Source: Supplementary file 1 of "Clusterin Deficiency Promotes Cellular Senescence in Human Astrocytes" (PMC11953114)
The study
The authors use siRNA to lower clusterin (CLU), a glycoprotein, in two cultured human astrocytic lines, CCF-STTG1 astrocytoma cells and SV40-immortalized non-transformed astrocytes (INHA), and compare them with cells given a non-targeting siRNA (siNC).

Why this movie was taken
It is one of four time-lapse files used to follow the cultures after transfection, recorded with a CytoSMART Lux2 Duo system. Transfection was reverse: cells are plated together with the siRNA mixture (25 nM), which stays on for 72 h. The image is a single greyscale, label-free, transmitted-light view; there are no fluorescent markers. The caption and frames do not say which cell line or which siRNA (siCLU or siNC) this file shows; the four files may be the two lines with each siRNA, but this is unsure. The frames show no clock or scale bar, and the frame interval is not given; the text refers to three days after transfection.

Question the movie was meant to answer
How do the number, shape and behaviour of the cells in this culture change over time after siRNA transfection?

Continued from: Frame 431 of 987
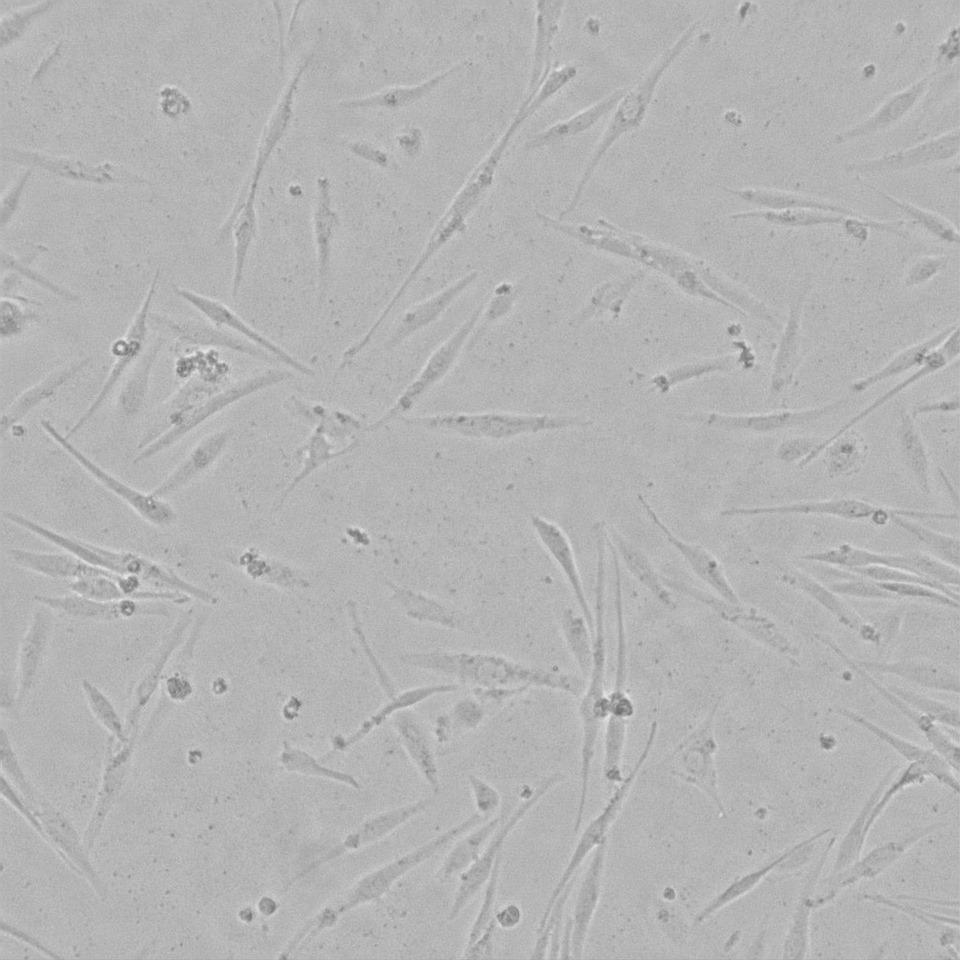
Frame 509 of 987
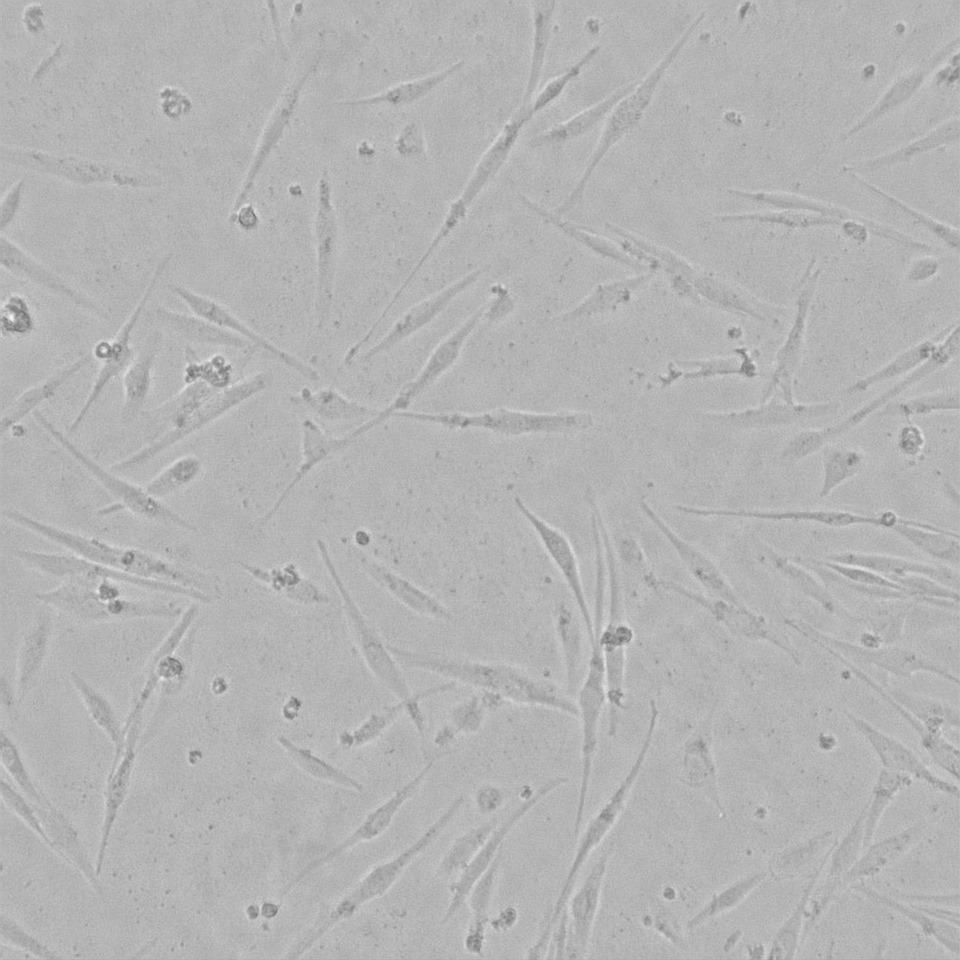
One astrocytic cell divides while its neighbours keep migrating. Among the parallel spindles that carry riders, the flat cell that had begun to thicken rounds up at frame 433, is a smooth sphere by frame 437, has two lobes at frame 443, and by frames 453 to 459 has become two thin, flattened cells. Such a sequence fits mitotic rounding, actomyosin-ring cytokinesis and re-adhesion; the dark riders beside it neither divide nor spread.

In one spindle the body follows its own leading process. Its thin process and the broad body beyond a curved neighbour prove to be one cell; over the interval the process thickens and the body's bulk advances into it, past the crossing. Actomyosin and microtubules probably move nucleus and cytoplasm forward along the anchored process. The curved neighbour meanwhile flattens and fades.

Other cells round up without dividing. A small granular cell becomes a dark ball by frame 447, shrinks by frame 459 and never re-spreads, so it is probably dying. Between frames 489 and 493, a spindle at the lower end of a longer one gives way to a round body that stays compact, so death is likelier than mitosis there. Nearby, a rounded, granular cell is replaced by a triangular, attached one, probably by re-spreading. Clusterin's role remains unreadable.

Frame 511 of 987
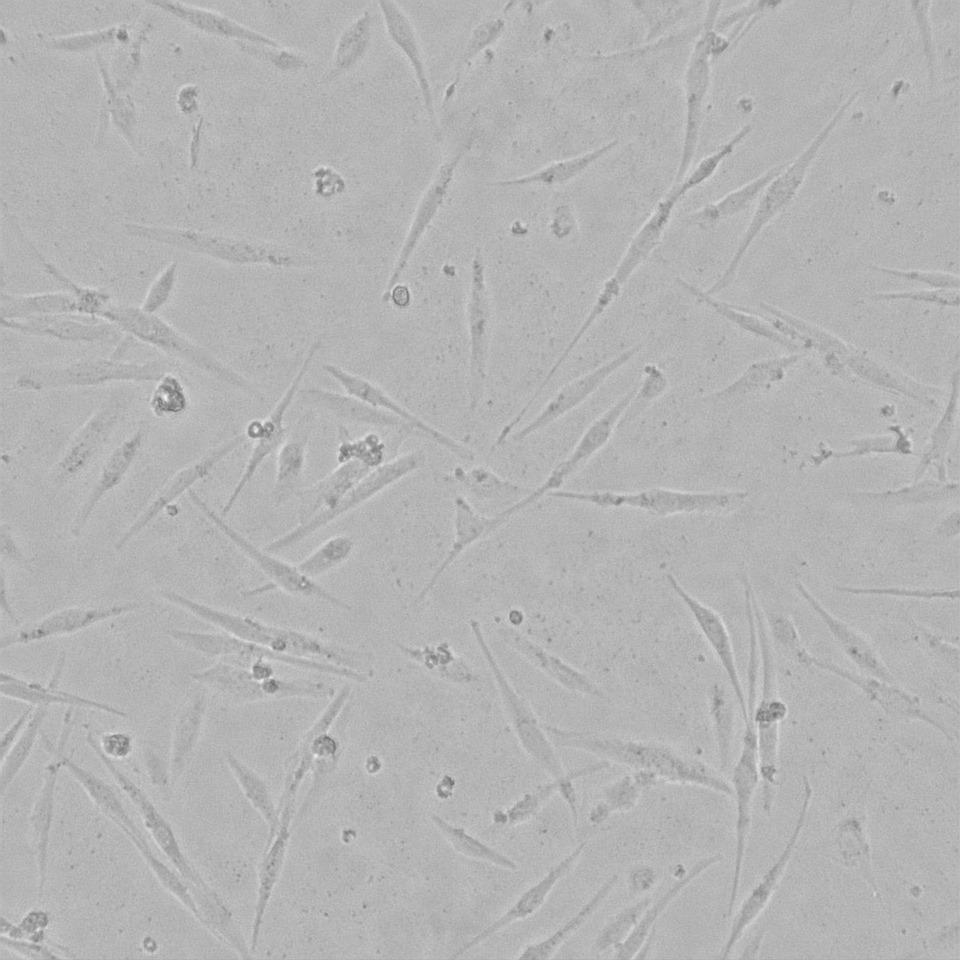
The astrocytic cells did not visibly migrate, divide or die over these two frames. Cells and debris are displaced together by the same large amount, so the dish or optics moved; the cells seen only now were brought into view, not born, and those missing at the opposite edges were not lost. Cell counts across this step are comparable only within the shared area.

Within that area, adhesions and shapes hold: the star-shaped cell still touches the long spindle, the parallel spindles keep their spacing, and the riders and the vacuolated group's cluster keep their places. Even round bodies on open substrate stay put relative to the cells, so they are probably stuck down.

The newly visible neighbours are also mostly spindle-shaped, with occasional refractile bodies among them, suggesting that the elongated state and scattered debris extend beyond the original view. Nothing here bears on clusterin.

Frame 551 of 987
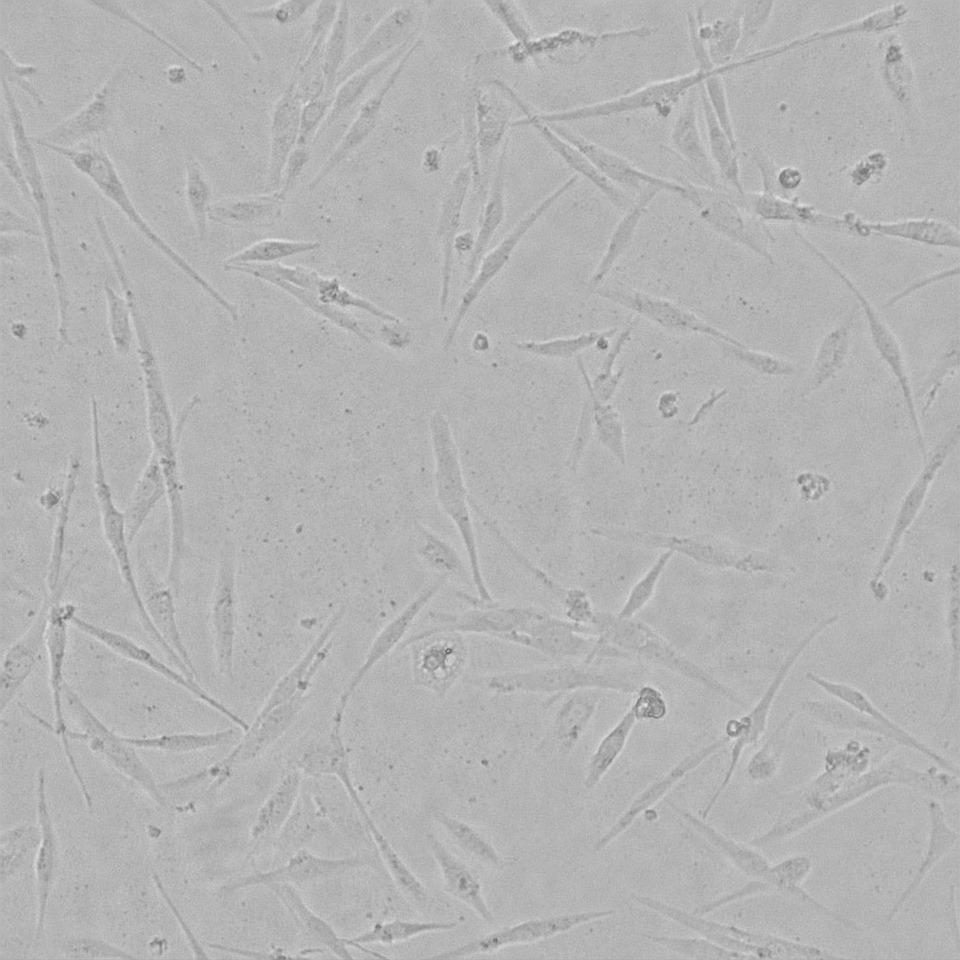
The astrocytic cells keep crawling and remodelling, most clearly where one spindle advances onto a dense, round cluster. It extends its front to the cluster by about frame 544, then its rear withdraws quickly, leaving a shorter, denser cell by frame 551. This looks like slow, actin-driven protrusion followed by faster actomyosin contraction once rear adhesions release; the compaction could also be early rounding. The cluster barely moves, so it is probably stuck down. The next cell broadens and loses its spindle axis, so neighbours need not change polarity together.

Earlier, the cluster riding on an upright spindle travels along it and changes outline by frame 524, supporting attachment or carriage by the cell. Across the culture, a spread cell contracts from frame 521 into a bright-edged body that looks lobed at frame 529; mitosis or death could do this, and the cell then leaves the view.

Between frames 529 and 531 the view jumps, taking the star-shaped cell and parallel spindles out of sight; the new cells are not growth. In the overlap, about a third of the field, the vacuolated group's cluster persists. A newly visible cell has large vacuoles within a flat skirt, so it remains attached, possibly stressed. I see no completed division, and clusterin's effect remains unreadable.

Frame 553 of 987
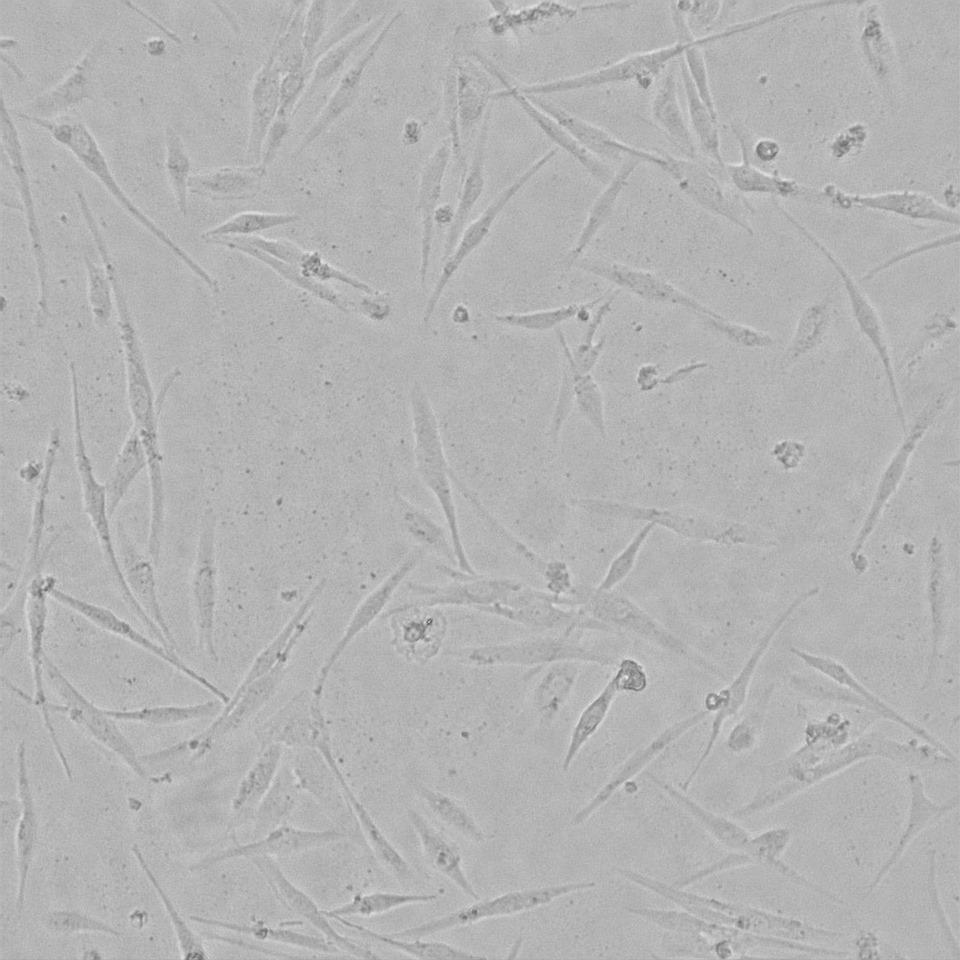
The astrocytic cells mostly hold their adhesions and shapes over this short interval. Cells and stuck debris are displaced together by the same amount, so the view moved again, and the cells newly seen at the margins are neither recruits nor daughters.

Allowing for that shift, the recently shortened spindle keeps its contact with the dense cluster while its free end becomes slimmer and slightly longer. This is probably renewed actin-based protrusion or tapering of a still-anchored rear, and it weakens my suggestion of early rounding. The flat cell with large vacuoles stays attached, but its skirt looks more ragged and its vacuoles change appearance. Ruffling, blebbing or focus could explain this, so it is not yet evidence of death.

On open substrate, a thin fragment swings round to meet the knobbly body beside it. Nearby cells do not move this way, so it is probably loosely held debris or a remnant, not a crawling cell. I see no division, and clusterin's effect remains unreadable.

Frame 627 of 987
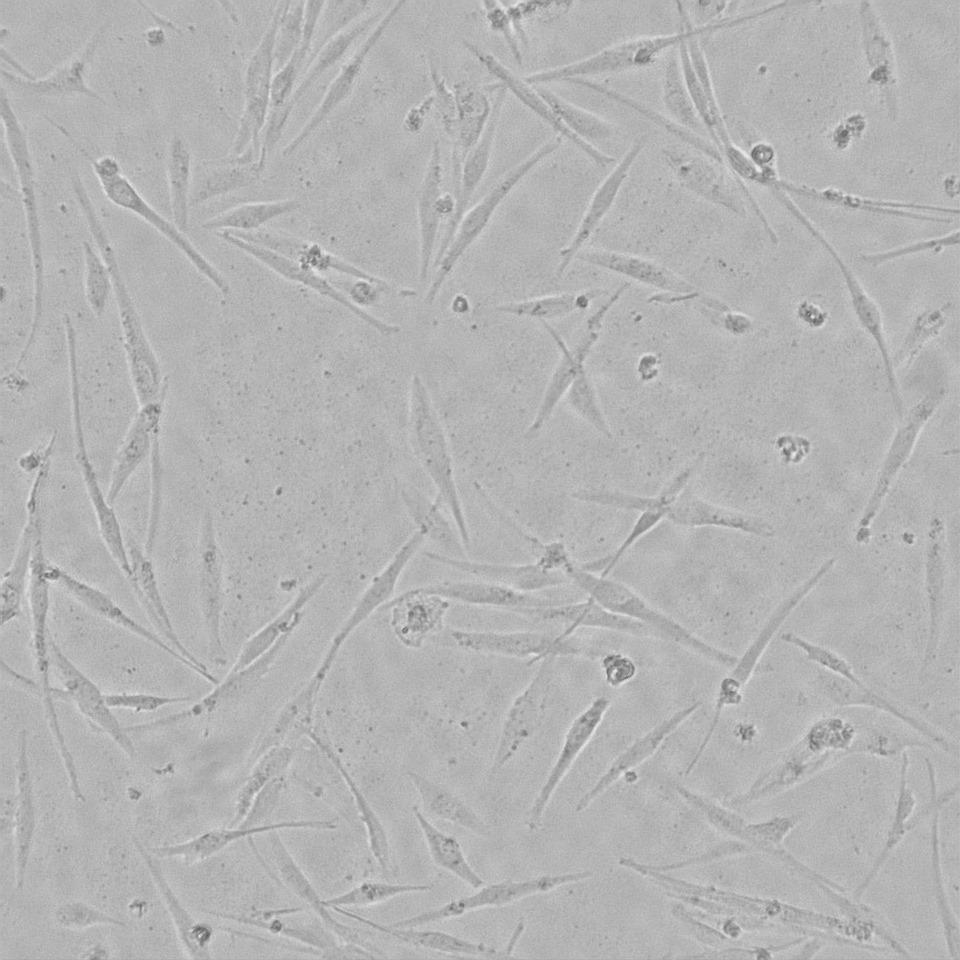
Two small, spread astrocytic cells probably die here, while their neighbours keep crawling. One, beside the spindle with round riders, contracts into a dense ball by about frame 569 and is a knobbly cluster by frame 581; the other, an oval cell near a long spindle, rounds up around frame 585 and breaks into lobes by about frame 597, then shrinks. Neither re-spreads or yields daughters, so apoptotic contraction and blebbing fit better than mitosis.

The spindle touching the dense cluster lengthens its free end, then abruptly lets go of the cluster at about frame 595. It does not simply leave: its freed tip extends back almost to the cluster by about frames 613 to 625 and has drawn in again at frame 627, probably alternating actin-driven protrusion and retraction at the same end. The cluster stays behind throughout, supporting my view that it is stuck down, and the cell's recovery rules out early rounding at frame 551. Another spindle pushes a thin process across several cells, and a faint oval cell re-polarises into a spindle.

The vacuolated flat cell changes between compact and spread outlines but stays attached, so its raggedness still does not establish death. Without the matched control, these deaths cannot be assigned to clusterin loss.

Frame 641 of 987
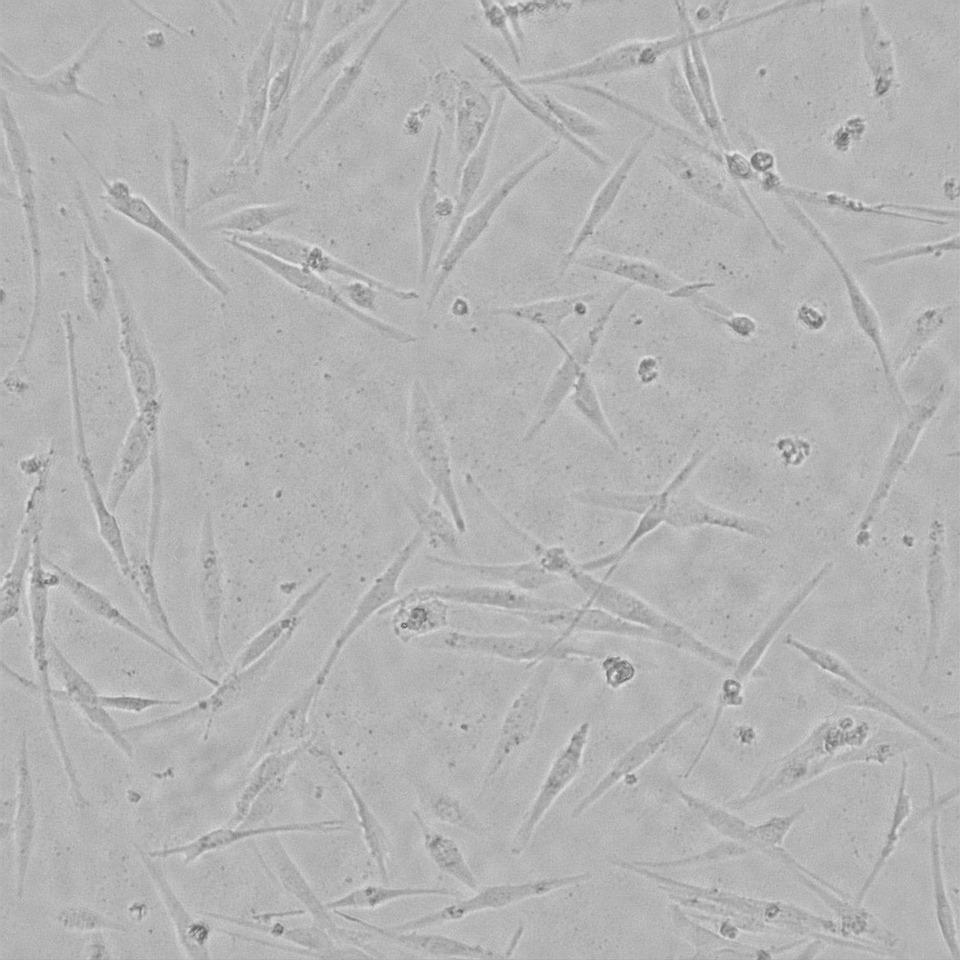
The astrocytic cells are crawling with a visible division of labour between front and rear. The isolated spindle below the dark, knobbly cluster travels steadily along its own axis, away from that cluster. Its leading tip advances while its rear follows, and its middle swells into a diamond. This is probably balanced actin-driven protrusion and actomyosin retraction, with the bulk of the cell gathering around the nucleus; the cluster stays put.

The spindle with round riders behaves differently: its far tip holds while its rear withdraws, mostly after frame 636, drawing the riders along. This again suggests they are attached, and that rear adhesions release quickly.

In the spread cell holding a large, vacuole-like cluster, the bodies loosen and separate while the cell remains flat, so this could be shifting vacuoles, blebs or cargo rather than death. The smaller vacuolated flat cell becomes denser at its centre, but it has done this reversibly before. I see no completed division, and clusterin's effect remains unreadable.

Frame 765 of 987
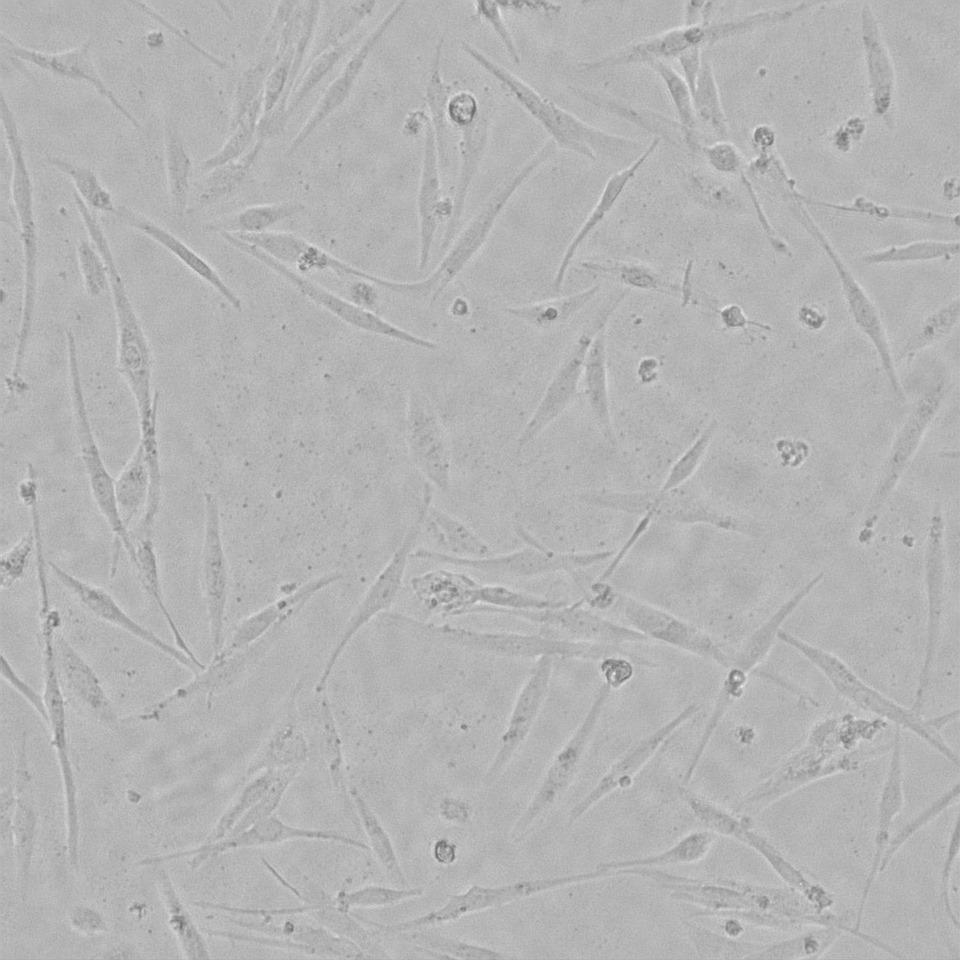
Two astrocytic cells divide here, and both show full mitotic rounding. The spindle with a rider at one end shortens at frame 659 and is a sphere with beaded retraction fibres by frame 667. It has two lobes at frame 671, blebs at 673, and by frames 677 to 681 is two tapered cells on the mother's axis, which then draw apart. A spindle far from it does the same: a sphere at frame 673, lobes at 681 to 685, then flattened, attached cells by about frame 697. Rounding to cleavage takes only about ten frames; actomyosin-ring cytokinesis and re-spreading along retained fibres explain it well.

Other cells round up for good. A flat, granular cell becomes a large, sharply bounded round body at about frame 673, and a small oval cell a compact ball by frame 671; another oval cell contracts near frame 661, leaving thin fibres. None divides or re-spreads, so death is likelier than normal mitosis.

Polarity remains reversible. A dense spindle withdraws its process back through a crossing, and the one that had let go of the dark cluster reaches back to it. Elsewhere a body climbs away from its thin, anchored tail. The large cell's vacuole-like cluster turns ragged, possibly disintegrating. Clusterin's effect remains unreadable.

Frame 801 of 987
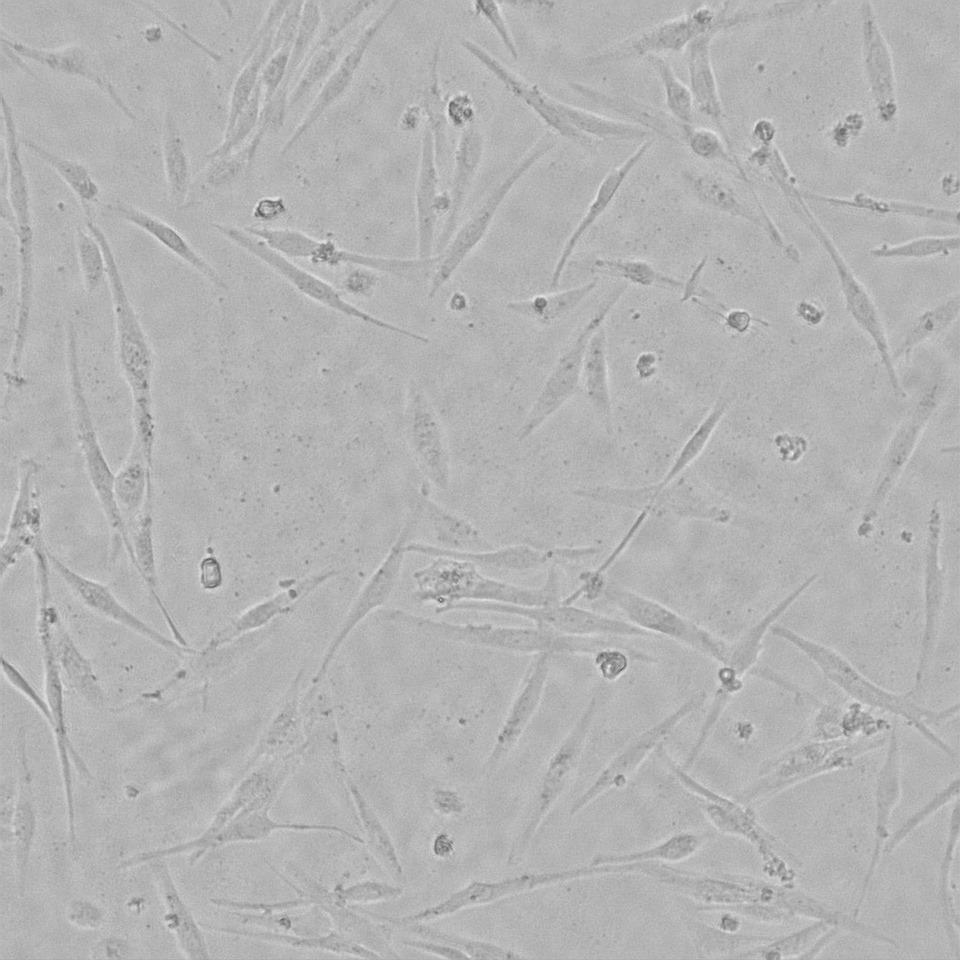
Two spread astrocytic cells abruptly round up. The isolated upright spindle keeps its shape through frame 789, but by frame 795 a compact, bright-edged body with a small knob at one end has replaced it. By frame 801 a second, irregular refractile body stands where a small flat cell lay beside the long spindles. Such speed implies rapid loss of adhesion with actomyosin contraction. Mitotic entry and early apoptosis both do this; I see no daughters or clear fragmentation yet, so the outcome is open.

The large, round body among the upright spindles shrinks and turns dark and knobbly, which fits late apoptotic condensation. At the left margin, a granular cell spreads up beside a spindle's process to its rider, probably using that process as a guide.

A correction: the vacuole-like cluster in the large flat cell draws together while the cell stays spread, so disintegration now looks less likely. Clusterin's effect remains unreadable.

